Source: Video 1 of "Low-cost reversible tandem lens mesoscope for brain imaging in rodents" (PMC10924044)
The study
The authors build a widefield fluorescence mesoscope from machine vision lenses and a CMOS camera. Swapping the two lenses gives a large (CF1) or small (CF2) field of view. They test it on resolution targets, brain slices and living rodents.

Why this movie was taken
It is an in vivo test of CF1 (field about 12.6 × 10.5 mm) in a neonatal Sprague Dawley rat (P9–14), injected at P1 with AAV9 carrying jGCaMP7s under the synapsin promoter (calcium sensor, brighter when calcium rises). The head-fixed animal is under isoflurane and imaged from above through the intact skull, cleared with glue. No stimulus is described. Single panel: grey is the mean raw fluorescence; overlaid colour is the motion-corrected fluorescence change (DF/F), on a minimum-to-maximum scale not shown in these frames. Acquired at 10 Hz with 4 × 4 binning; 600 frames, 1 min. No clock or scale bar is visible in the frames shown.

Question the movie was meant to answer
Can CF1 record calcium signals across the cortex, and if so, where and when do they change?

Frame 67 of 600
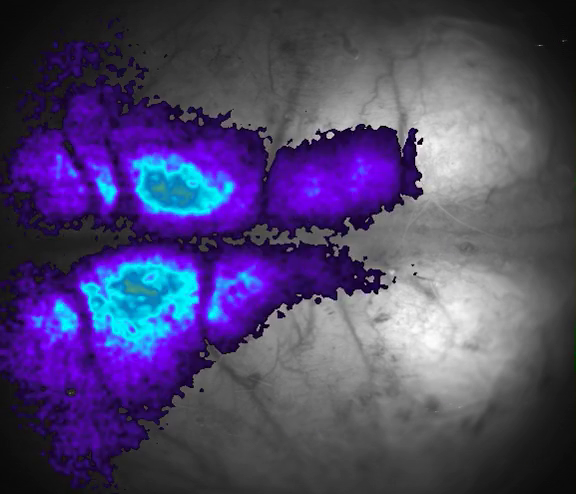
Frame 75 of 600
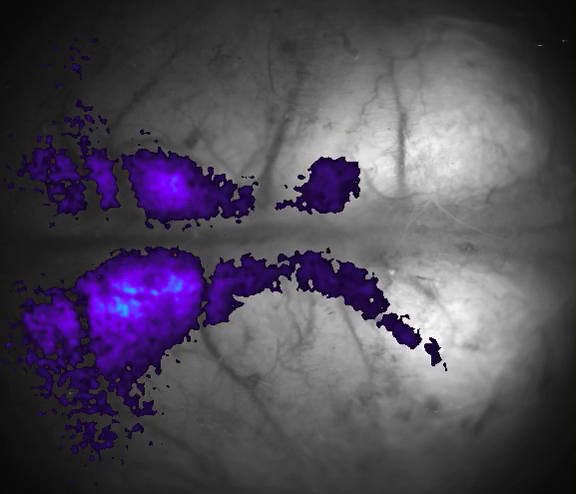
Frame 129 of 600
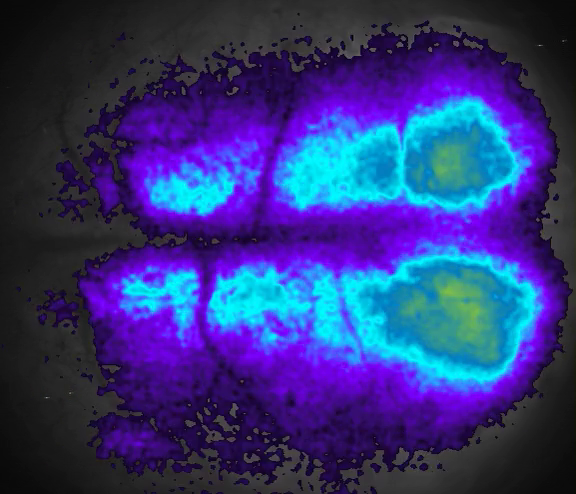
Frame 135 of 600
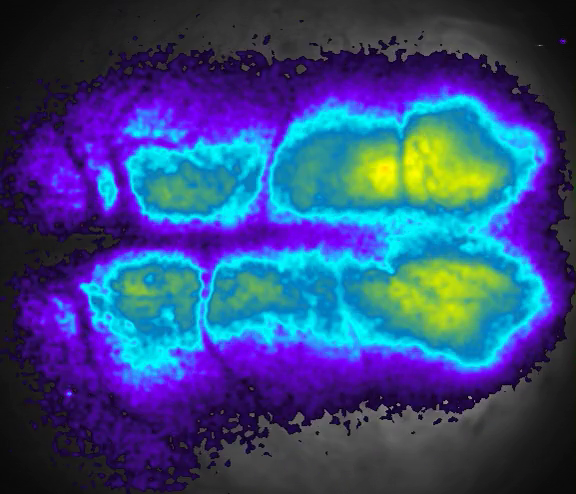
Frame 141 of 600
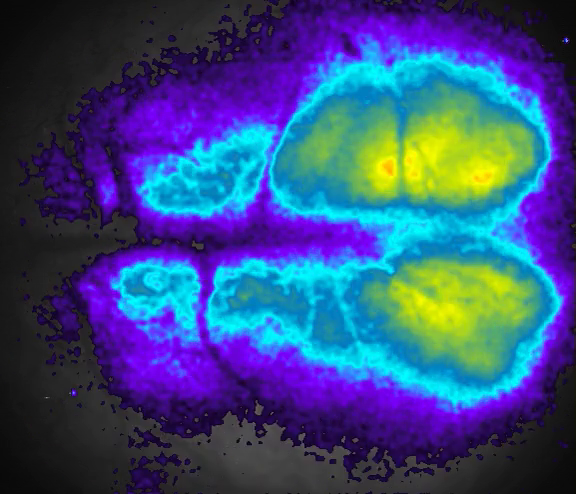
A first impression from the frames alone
A mirrored functional border may run through each bright patch, separating a medial network from an outer one. At frame 86 both patches are active in roughly mirrored shapes that spare a notch at their inner, midline-facing side. At frame 231 the weak parasagittal chain includes spots near those spared notches, while the outer patch is silent. At frames 67-69 the medial event also spreads toward the inner side of hemisphere A's patch before most of the outer patch is active. The inner patch may therefore belong with medial cortex and the outer patch with another area, joined only in large bursts. This could be an areal boundary, for example between medial association and primary sensory cortex (inference; areas are not identified). There is some overlap at frame 69, so the border is not absolute. Refractoriness after the medial event could also explain the notch in frame 86, but less easily the outer silence in frame 231.

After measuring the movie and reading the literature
Inner and outer cortex sometimes fire separately
In one minute from one anaesthetised rat pup, a strip of cortex beside the midline was active without the neighbouring outer patch, on both sides, in 4 of 17 activity episodes, and the outer patch without the strip in 9 of 17, but the edge between them moved by a millimetre or more and a fixed border is not shown.

In this single one-minute recording, two parts of the bright end of each hemisphere sometimes fire separately: a strip beside the midline and a patch further out. A fixed border between them is not shown, and the one test aimed at it came out against it.

The first reader's frames hold up with a correction. Frame 86 has notches on the midline side of both patches. But that tissue had been active four to six frames earlier, at or near the patch's level, and simply faded sooner. Frame 231 shows a weak parasagittal chain that barely touches the notches; two frames later it fills 80% and 96% of them while the outer patches stay near threshold. The same pixels thus change rank between events, which argues against saturation, although the notch does lie on the brightest raw fluorescence.

Across 17 activity epochs, the medial strip is active without the outer patch on both sides in four, one of them only the tail of a large burst. The outer patch is active without the strip on both sides in nine. Frames with both active remain the commonest class. At equal distance, points separate more across the hemisphere than along it, and two-part factors from the two halves of the movie agree at about 0.9, though such factors would also divide a gradient. Refractoriness is not required: outer activity near frames 190 and 467 follows seconds without visible medial activity.

The counter-evidence is substantial. Edges wander between about 1 and 3 mm from the midline. The correlation dip is no deeper than after jittering events, shifts when all frames are used, and notch and patch still correlate at 0.78-0.79. Outer activity enters the notch within half a second, one event begins between the territories, and a small event at frame 246 includes both. Mirroring is strong in some events but median overlap in small frames is only 0.15.

I favour two partly separable territories with a broad transition (about 60%) over a continuous sheet with several wave origins (about 30%). Areas and cause are untested; retrosplenial against visual cortex is inference, since orientation is unlabelled.

The paper prints the notch and the strip in Figure 6 but does not discuss them. The mouse movies do not repeat the pattern, though they are no fair control. Separable retrosplenial and visual components under isoflurane are known in adult mice. What is left is a modest neonatal rat case from one animal, displayed above a 5% cutoff.

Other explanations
(a) Continuous tissue with waves starting medially or laterally and no areal boundary: about 30%. For: moving edges, spread across the notch, failed jitter test, notch-patch correlation 0.78-0.79. Against: greater mediolateral than front-to-back separation; event 231-237 ends at 2.1-2.3 mm.

(b) Refractoriness as main cause of the frame 86 notch: about 15%. For: the frame 62-75 medial event precedes it and the notch fades early. Against: the notch reached or approached patch level at 80-82; frames 190, 307 and 467 leave the notch 0-15% active or at rank near 0 with no medial event in the preceding seconds. A shortened response is not excluded.

(c) Display or brightness artefact: 5-10% for the whole pattern, higher for the notch outline. For: cut at 5%; the notch lies on the brightest raw area (grey 206 and 215 v 119 and 146), where scattered light gives less DF/F. Against: the same pixels outrank the patch at frame 233 (3.8/5.8 v 0.7) and 137 (28-30 v 12-17).

(d) Vessels or bone: under 5%. Cross-veins make visible gaps; no parasagittal vessel seen along the transition. Sutures not mapped.

(e) Motion or blood volume: no control channel. Rises up to about 70% DF/F with propagating fronts make it unlikely as main source (inference).

Rivals (b)-(e) may each contribute to the notch, so the figures are not meant to sum to one.

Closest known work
Nearest: PMC11116703 (opened). Adult mice (3 animals), widefield red calcium sensor, isoflurane. Independent components separate retrosplenial from visual and other groups, and retrosplenial coactivation dominates deep anaesthesia. Same: medial cortex separable under isoflurane. Differs: adult mouse, named areas. Left as new: only the neonatal rat case, in one animal, and the moving transition.

PMC7266618 (opened): neonatal mice and rats, the AAV9 sinus method; rat widefield traces at P6 and activity 'domains' in mouse at P10. Same: preparation and spontaneous activity. Differs: the passages read describe no medial/outer boundary.

PMC12894671 (opened): awake mice, voltage imaging; evoked 5-Hz episodes occur in visual and retrosplenial cortex together or in visual alone, rarely retrosplenial alone. Differs in signal, species and state; medial-only phases occur here.

PMC12160389 (abstract opening only): stereotyped spontaneous activity in ferret visual cortex before eye opening.

PMC3962269 (retinal waves, from memory): not in the open collection; a lead only.

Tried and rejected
Seed correlations over all frames are dominated by large bursts and show no border; only small-event frames separate the territories, a selection that favours separation. Neighbour-strip correlation looked consistent across halves and hemispheres (1.1-1.6 mm) but failed the jitter test and bootstrap, and moved to 3.1-3.5 mm with all active frames: rejected as proof. NMF with k = 4, 6, 8 gave medial and outer parts but also splits gradients. The first mouse mirror test used a badly fitted midline, replaced in a check. A two-movie activity map ran out of memory. Identical successive frames lie in quiet stretches. Edge glow at 581-600 looks like an edge or movement effect; the 589-600 epoch is still among the 17 and counts only towards the bottom outer-only total, not the two-sided counts.

